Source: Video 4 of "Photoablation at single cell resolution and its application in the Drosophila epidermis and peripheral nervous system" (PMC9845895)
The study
The authors aim near-infrared femtosecond laser pulses at single chosen cells in the epidermis and touch-sensitive bristles of living Drosophila pupae, then follow the targeted cell and its surroundings by confocal microscopy.

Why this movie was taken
It follows one bipolar sensory neuron of a developing tactile bristle after the laser was aimed at its cell body (780 nm, 70% power, two iterations, circle about 1.4 µm wide). The companion movie of the laser step gives the stage as 60 h after puparium formation; this is probably the same stage. Membrane-localized GFP (elav-GAL4, UAS-mCD8::GFP) shows the neuron's shape. The two panels appear to show the same view, left in yellow, right in grey with a blue dot marking the cell body. The axon and dendrite are not labelled in the frames. Z-stacks are shown as projections, one per minute; the printed clock runs from 0 to 186 min. Scale bar 5 µm.

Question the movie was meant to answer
How do the cell body and processes of the neuron behave over time after the cell body is targeted?

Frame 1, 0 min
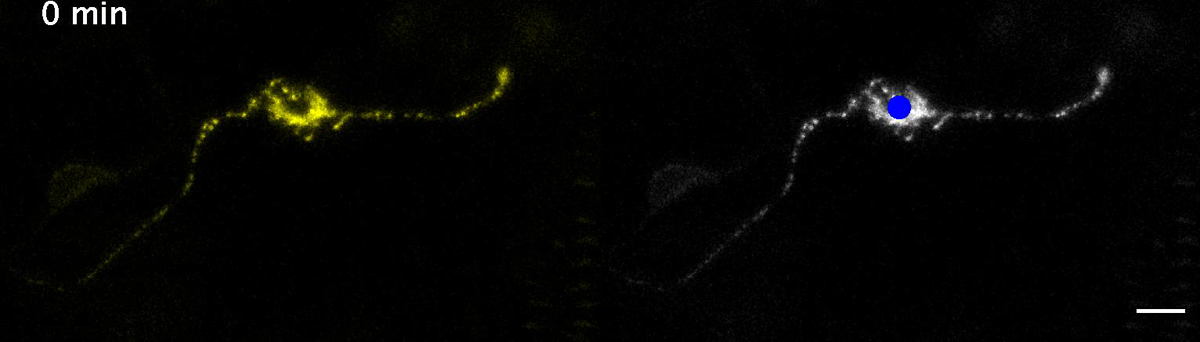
This is the single sensory neuron of a developing tactile bristle, a bipolar cell that links the cuticle to the central nervous system. In the mature organ, the dendrite tip sits at the bristle base, where deflection opens mechanosensitive channels, and the axon carries the resulting spikes centrally. The soma supplies both processes with protein and membrane, so injuring it tests whether they can persist without a healthy centre and whether the cell dies at once or declines gradually.

At clock zero the neuron still holds its bipolar form but is already damaged. The companion laser movie appears to show this same cell: before the pulse its soma is smooth and about 9 by 4.5 µm, and both processes are nearly continuous; ten seconds later a dark spot under 2 µm wide has opened in the soma and the processes are punctate. Here mCD8::GFP outlines a soma about 7.5 by 4 µm with a dark interior, which may combine the targeted spot and the nucleus, and short protrusions that were absent before the laser. The puncta are therefore early injury beading, not normal varicosities. The shorter process ending in a swollen tip is probably the dendrite; the longer one, which bends twice and fades distally, is probably the axon. Neither is obviously severed. A dimmer cell body near the axon, unchanged by the pulse, may be a neighbouring neuron and a useful untargeted comparison. Retained shape does not show that the targeted cell is viable.

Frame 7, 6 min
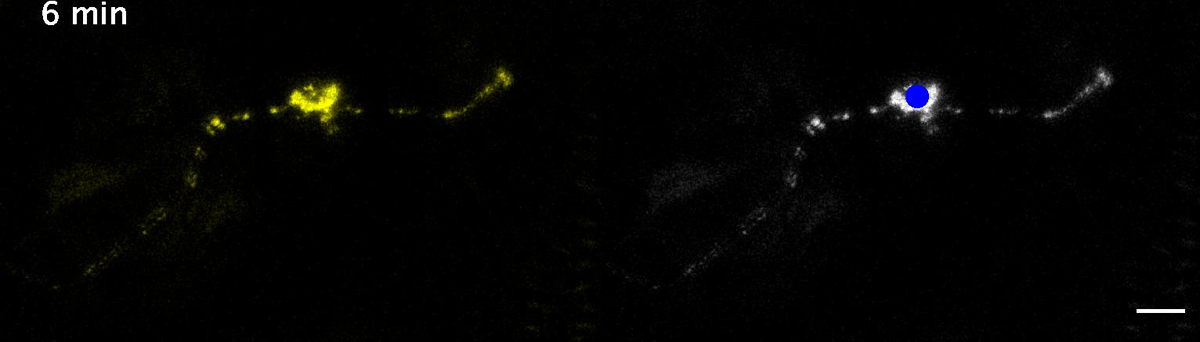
The injured neuron is contracting its soma and its processes are becoming more beaded, so damage aimed at the cell body already affects the whole cell. For the first two to three minutes the soma stays broad, with short protrusions. By 4 min it has become a compact ring about 4 µm wide and most protrusions are gone; it then turns lumpy, with a small extension by 6 min. mCD8::GFP brightens as the soma narrows, which fits membrane being packed into less area rather than new synthesis, too slow for this. The soma also shifts about 2 µm toward the dendrite tip, which barely moves.

Near the soma, both processes break into spaced beads with dim stretches between. Calcium entry, cytoskeletal breakdown and actomyosin contraction could drive both changes, but none is reported here. Thin links may persist below detection, so this is not proof of severing. The neighbour also blurs, so the distal axon's dimming may partly reflect motion or focus.

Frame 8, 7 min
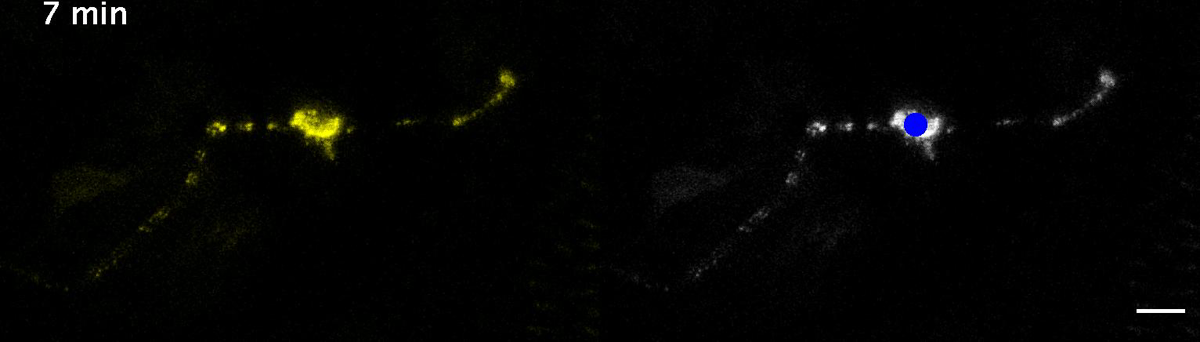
The injured neuron's soma is displaced about 3 µm sideways within a minute but does not contract further, holding at roughly 5 µm across. The dendrite tip and the dimmer neighbouring cell hardly move, so this is local displacement rather than drift of the field.

The processes follow in a graded way: the axon bead nearest the soma moves almost 2 µm, the next about 1 µm, and the cluster at the axon's bend very little. The soma now lies nearly in line with both processes. This suggests that the beads are still mechanically coupled to the soma, by membrane links too thin to detect or through the surrounding tissue, which weakens the case for severing. Tension along the processes could pull the soma into line; deformation of nearby epithelium or a twitch of the pupa would also fit.

The extension from the soma changes from separate clumps to a tapered spike about 2 µm long, so its membrane is still being reshaped. That does not distinguish active cytoskeleton from passive pulling, and the cell's fate remains open.

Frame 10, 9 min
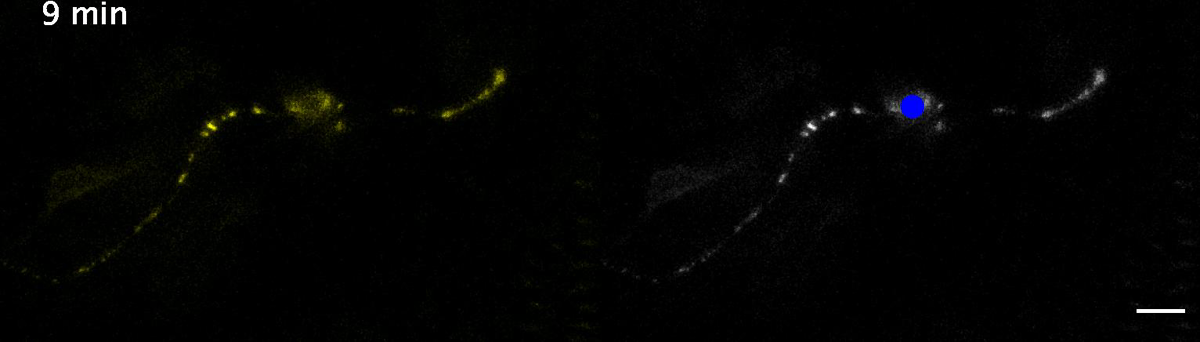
The neuron's soma loses its sharply defined membrane while both processes persist, so the cell body is now failing faster than the axon and dendrite. At 8 min mCD8::GFP still marks a bright rim; by 9 min only a dim haze about 5 µm across remains, and the tapered spike has given way to a separate clump on the dendrite side. The processes and neighbouring cell keep their signal, which argues against general bleaching.

The abruptness suggests rupture or fragmentation of the soma membrane, probably necrosis-like, since orderly apoptosis usually takes longer. Movement of the soma partly out of the imaged depth could look similar, so a return of the rim would weaken this reading.

The axon near the soma settles into a smooth arc by 8 min, then holds. Its distal stretch resolves as a fine beaded thread, so its earlier dimming was at least partly motion or focus, and the process has not yet degenerated.

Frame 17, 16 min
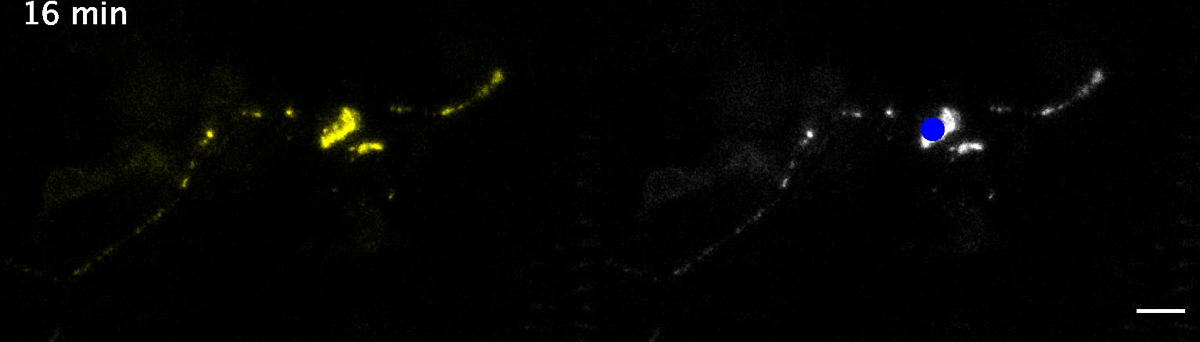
The injured neuron's soma is condensing into a dense remnant, and a separate piece of membrane now lies beside it. The haze persists to about 11 min, then mCD8::GFP brightens steadily into an irregular body roughly 4-5 by 2 µm, with no dark centre left. By 16 min the soma and fragment together carry as much signal as the soma did at 7 min, so most of the loss at 9 min was probably depth or motion rather than rupture. But the smooth rim does not come back, so collapse and fragmentation of the soma still fit best.

At 12 min a hollow fragment about 2 µm across appears off the dendrite side, probably from the earlier clump, then flattens into a rod. It could be a shed bleb or a torn piece of soma. From the same minute a dim, irregular, cell-sized body about 5 µm wide and up to 11 µm long extends from the fragment away from the soma, with a bright fleck at its edge. Granular haze has also gathered along the axon's first bend. These are plausible phagocytes, since pupal hemocytes take up necrotic debris at wounds (PMC6101747), but nothing here identifies them or shows uptake.

The soma drifts about 3 µm off the line of its processes. The nearest axon bead follows while the bend stays put, and the beads grow sparser, so the proximal axon appears stretched or thinned. The dendrite barely changes.

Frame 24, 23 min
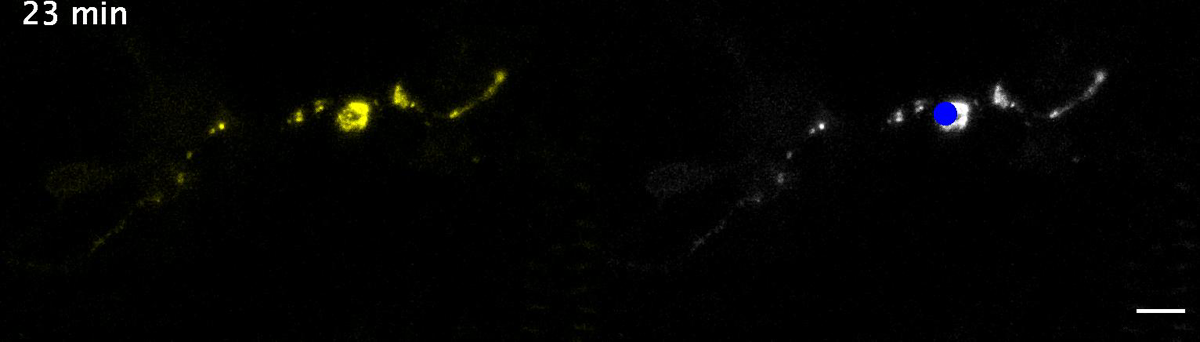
The dying soma is rounding into a compact, membrane-bound remnant while the proximal axon comes apart. By 20 min mCD8::GFP again outlines a thick rim, which by 23 min is a ring about 3 µm across with a dark interior. The loss of that interior at 16 min was therefore temporary, so collapse with continued shrinkage fits better than gross rupture, though viability remains untested.

From about 20 min the axon beads gather next to the soma, while the bend, previously fixed, shifts about 1.5 µm toward it. A gap of roughly 7 µm opens between them, suggesting severing or extreme thinning. The distal axon is dimmer and patchier, possibly early degeneration or a focus change. The dendrite tip stays anchored.

The shed fragment, hollow again at 17 min, travels about 6 µm past the soma to the dendrite's opposite side. Over the same minutes the dim cell-sized body beside it moves about 11 µm in a similar direction, fleck included, and ends at the base of the dendrite. A motile cell dragging or pushing the fragment is therefore a good candidate, although the two do not move as one and the cell is unidentified. The axon bend and dendrite stay nearly still, which argues against a shift of the whole tissue.

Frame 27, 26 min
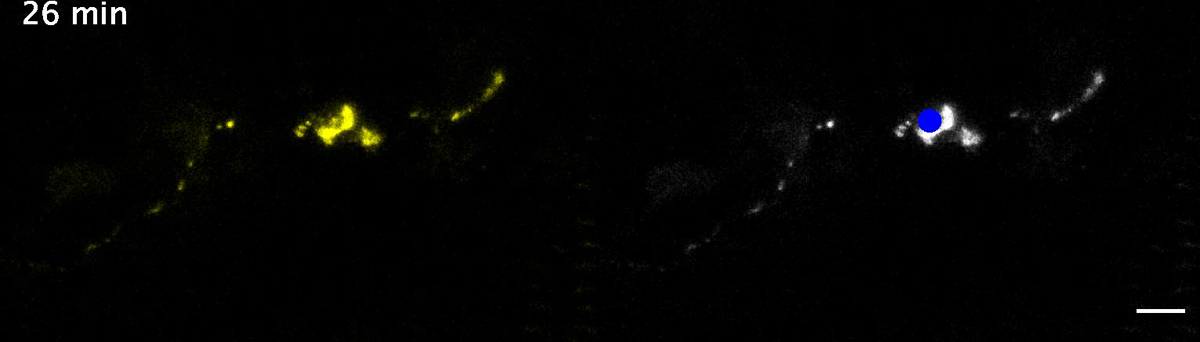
The dying soma is still being reshaped and shoved about, and its shed fragment moves independently of it. By 24 min the fragment lies against the soma's dendrite side; at 25 min it cannot be separated from a rounded ring with a dark interior, and at 26 min a similar piece sits on the soma's other flank, joined by a faint bridge. This is probably the same fragment passing over or under the soma, though brief fusion and a new bleb would look alike. The soma itself becomes notched and shifts 1-2 µm toward the axon.

The dendrite and axon bend barely move, so bulk tissue motion is unlikely. The dim cell-sized body that travelled with the fragment now stays at the base of the dendrite, about 7 µm from it, so it is not visibly making this return movement; a thin extension or another cell could be, but none is seen.

The proximal axon stump remains a thin beaded strand, and the roughly 7 µm gap to the bend persists, strengthening the case for a break. The distal axon still resolves as a thread, so its earlier patchiness was largely focus or motion. The dendrite, too, now lacks a visible link to the soma.

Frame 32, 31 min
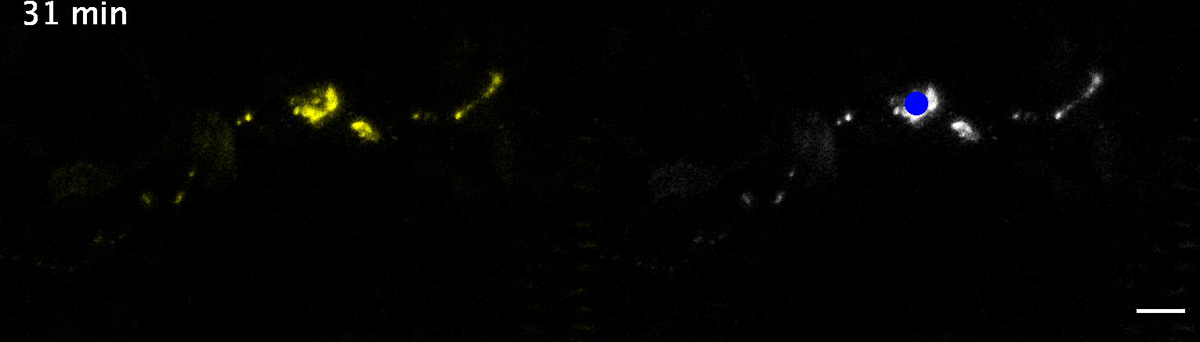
The neuron's soma has separated from its shed fragment and is drawing in what remains of the proximal axon. From 27 min a clear gap replaces the faint bridge, so the 26 min contact was probably overlap or a brief tether rather than lasting fusion. The beads of the axon stump gather into small knobs on the soma's flank, consistent with the stump retracting. The soma stays nearly still from 27 to 30 min, as a mottled rim around a darker centre, then shifts about 1.5 µm away from the fragment.

The bead at the axon bend advances about 2 µm toward the soma, and the 7 µm gap shrinks to about 5 µm. This weakens the case for a clean break: a thin tether could be shortening, or surrounding tissue could be closing in. A dim, unidentified cell-sized body beside the bend moves the same way; it may be a neighbouring cell or a phagocyte.

The dendrite stays anchored. The distal axon is still a beaded thread at 30 min, so its patchiness at 31 min does not show degeneration.

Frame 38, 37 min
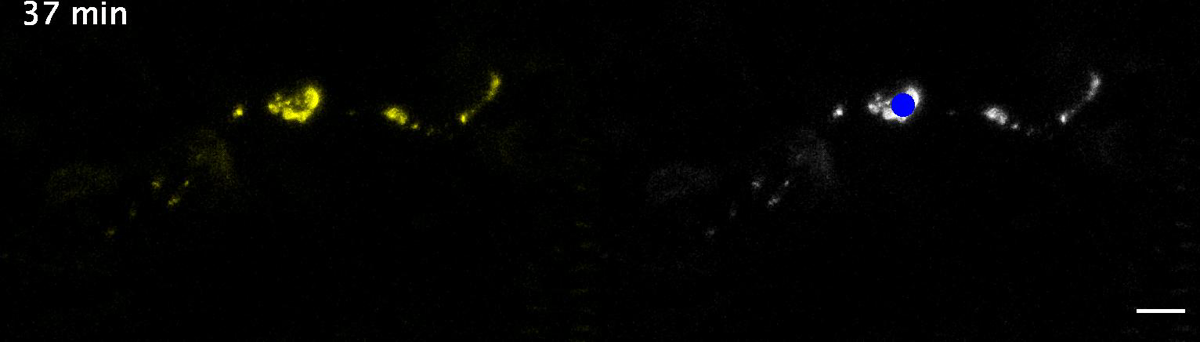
The dying neuron's shed fragment leaves the soma and moves to the base of the dendrite, while the soma keeps its compact rim. The fragment lingers about 6-7 µm from the soma until 34 min, jumps roughly 5 µm toward the dendrite within a minute, then slips back slightly. The soma and dendrite tip barely move during the jump, so bulk tissue motion cannot explain it. Sudden release of a tether, pull along a thin dendritic strand or carriage by an unlabelled phagocyte are all possible; the small beads between fragment and dendrite at 37 min favour a strand, without proving continuity.

On the axon side, two beads stand clear of the soma from 33 to 36 min, then rejoin its flank as a lumpy extension. My earlier reading of steady stump retraction was too simple: the remnant moves out and back. The distal axon resolves only as scattered beads by 37 min, which could be early fragmentation or focus.

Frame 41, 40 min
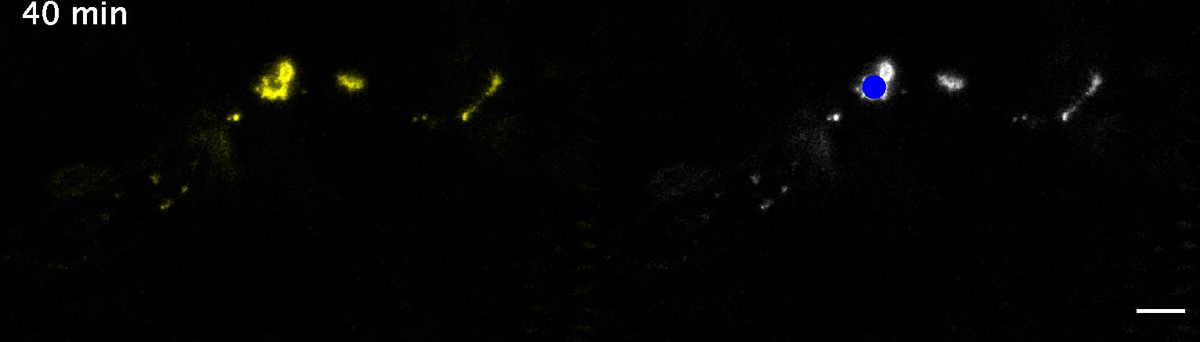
The shed fragment reverses and heads back toward the dying soma, probably carried by something that also holds other debris. It stays beside the dendrite at 38 min, jumps about 3.5 µm away by 39 min and continues at 40 min. A tiny fleck between it and the soma makes the same moves, keeping about 5 µm from the fragment. A stiff link or a shared carrier, such as an unlabelled phagocyte, would explain this. The small beads near the dendrite stay behind, so I now doubt that a dendritic strand was pulling the fragment at 37 min.

The soma moves about 1 µm toward the axon, then at 40 min shifts sideways almost 2 µm together with the fragment, while the dendrite and axon bend stay put. Deforming tissue around the debris could also do this. The soma's axon-side lumps merge into its rim by 39 min, and it becomes two-lobed at 40 min, so its membrane is still being remodelled. The distal axon remains scattered beads.

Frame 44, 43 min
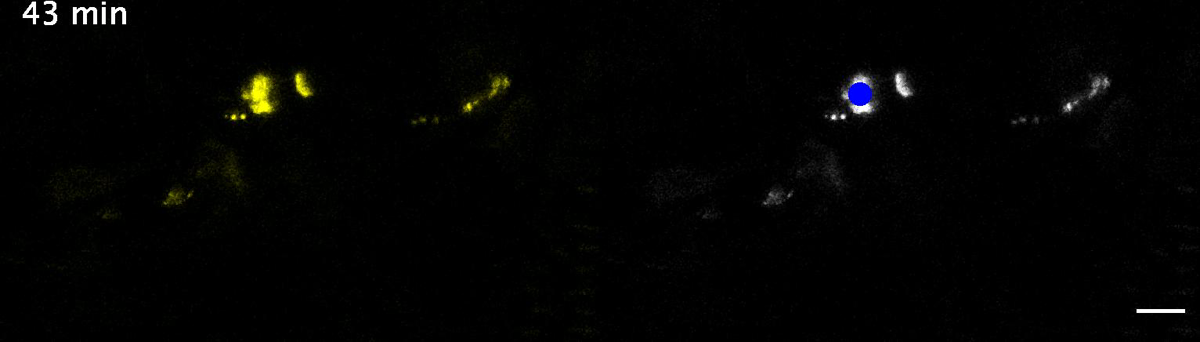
The dying soma and its shed fragment are drawing together again, the fragment doing most of the travelling. Between 40 and 43 min the fragment moves about 5 µm in uneven steps and turns from pointing at the soma to lying across its flank, while the soma slides about 2 µm toward the axon. The dendrite stays anchored, so something local is acting, such as a tether, squeezing tissue or an unlabelled phagocyte. The small fleck is no longer resolved between them, so the idea of a shared carrier gains no support.

The soma's membrane refolds from a partitioned ring at 41 min into a denser, two-lobed mass, probably by further collapse.

The soma closes in on the axon-bend bead, which barely moves. The bead's split into several specks may be motion between optical slices rather than new fragmentation, since the distal axon and dendrite also look doubled. The dim body beside the bend shifts about 2 µm away without it, arguing against the firm coupling their shared movement suggested at 31 min.

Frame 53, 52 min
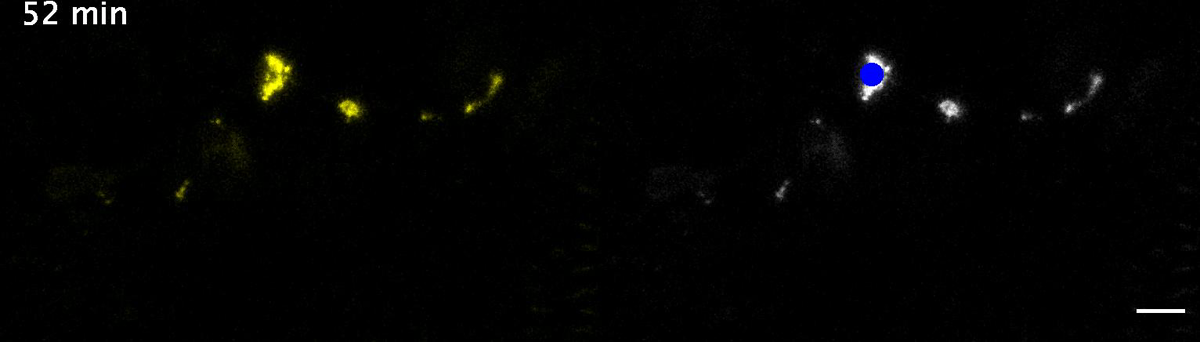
The dying neuron's shed fragment swings back toward the dendrite instead of rejoining the soma, so their approach at 43 min was one phase of a back-and-forth movement. Only 3-4 µm separates them at 44-45 min, then the fragment jumps about 10 µm in a single minute. The gap peaks near 15 µm at 47 min, then closes to about 8 µm by 52 min. Meanwhile the fragment changes from a bar to a compact body with a short tail pointing at the soma, and a faint fleck lies between them. That revives the possibility of an elastic tether, although an unlabelled phagocyte or pulsing tissue would also fit; the dendrite tip stays anchored.

The soma rounds up, then by 52 min is an angular remnant, displaced 2-3 µm. The bead at the axon's first bend, which the soma nearly touched at 43-44 min, is its own remnant rather than a piece of soma: its specks merge again by 45 min, it slips 2-3 µm away from the soma by 48 min and dims to about a third of its 44 min signal by 52 min. A second bead, at the axon's lower bend some 8 µm farther along, stays bright, so the axon remnant nearest the soma is failing first.

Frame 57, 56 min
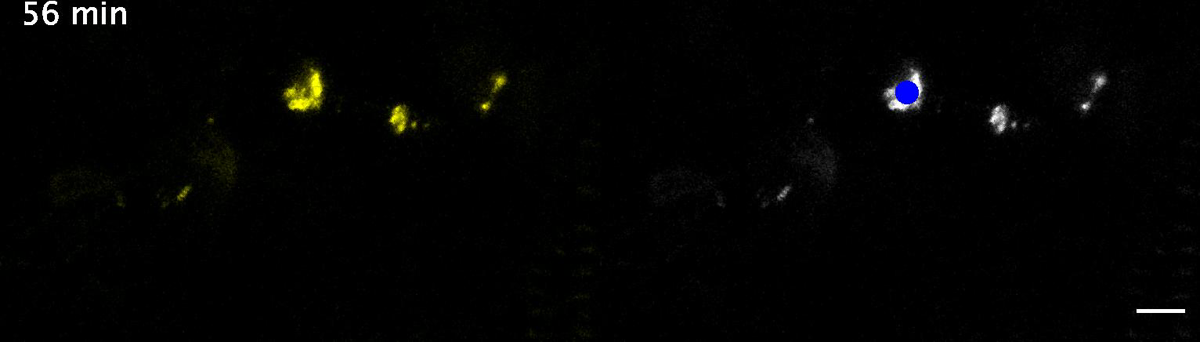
The dying soma and its shed fragment are both heading toward the dendrite, while the dendrite itself begins to shorten. Through 54 min the two pieces stay about 8 µm apart. By 55 min they step about 1.5 µm together, then at 56 min the fragment jumps roughly 4 µm and the soma follows by about 2 µm. Neither axon-bend bead follows, so a local force is acting: perhaps a stretchy tether, moving tissue or an unlabelled phagocyte. The bead at the first bend keeps fading in place, while the one at the lower bend holds its signal.

The fragment ends up beside the small beads, which had been creeping toward it since 52 min. That suggests a weak link or shared surroundings, though chance contact is possible.

Between 54 and 55 min, the dendrite's inner end withdraws about 1.5 µm toward its anchored tip, leaving a two-beaded stub. This may be an early sign of its breakdown, but focus could hide a thin stretch. The soma's membrane refolds into a lopsided cup without shrinking further.

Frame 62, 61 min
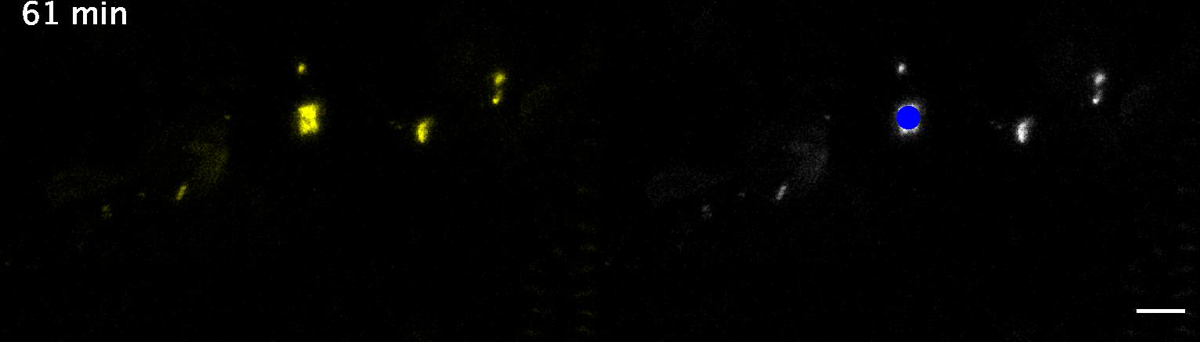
The dying soma is condensing further and leaving a small membrane bead behind, probably by pinching off or tearing away the lobe it had at 56 min. The bead clears the soma's edge between 57 and 59 min, then drifts little while the soma steps about 2 µm per minute away from it, opening a 5 µm separation. By 61 min, mCD8::GFP marks a dense block about 2.5 by 3.5 µm, down from a cup over 4 µm across. Its hidden interior could again be temporary, as at 16 min.

At 57 min the older fragment jumps between 4 and 5 µm toward the dendrite and the soma moves about 2 µm the same way; both then reverse. This graded movement fits a stretchy link or shared moving tissue. The small beads near the fragment barely join its jump, weakening the link to it I suggested at 56 min.

The dendrite's inner bead draws a little under 1 µm closer to its anchored tip by 60-61 min, so shortening probably continues. The axon's lower-bend bead holds still, its first-bend bead is now a faint speck, and the distal axon remains sparse beads.

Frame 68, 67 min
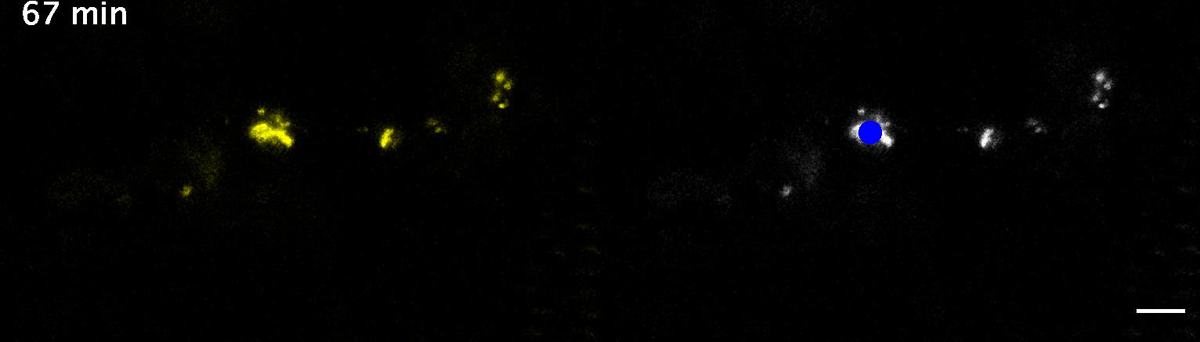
The dying soma and its shed fragment now travel together toward the axon, while the bead left behind at 61 min returns to the soma. The bead closes the 5 µm gap steadily and touches the soma's edge by 65-66 min, but at 67 min it is again a distinct spot on the soma's flank, with smaller ones beside it. It has therefore come back into contact without clearly fusing; a thin remaining tether or pressure from the surroundings could have brought the pieces together.

From 62 min the soma and fragment stay about 13 µm apart, ending near 12 µm after both step about 2 µm at 67 min. A faint fleck keeps pace on the fragment's soma-facing side. The small beads near the dendrite stay behind, so coupling runs toward the soma rather than to them. A tether, moving tissue or an unlabelled phagocyte all remain possible.

The soma spreads from a block into a lobed mass about 4.5 µm wide, so the condensation at 61 min was temporary. The dendrite splits into specks at 65 and 67 min but recovers at 66 min, suggesting motion between slices rather than fragmentation. The axon's first-bend bead can no longer be followed by about 65 min, whereas the lower-bend bead holds, so the axon is being lost unevenly from the soma side. The distal axon fades, perhaps only through focus.

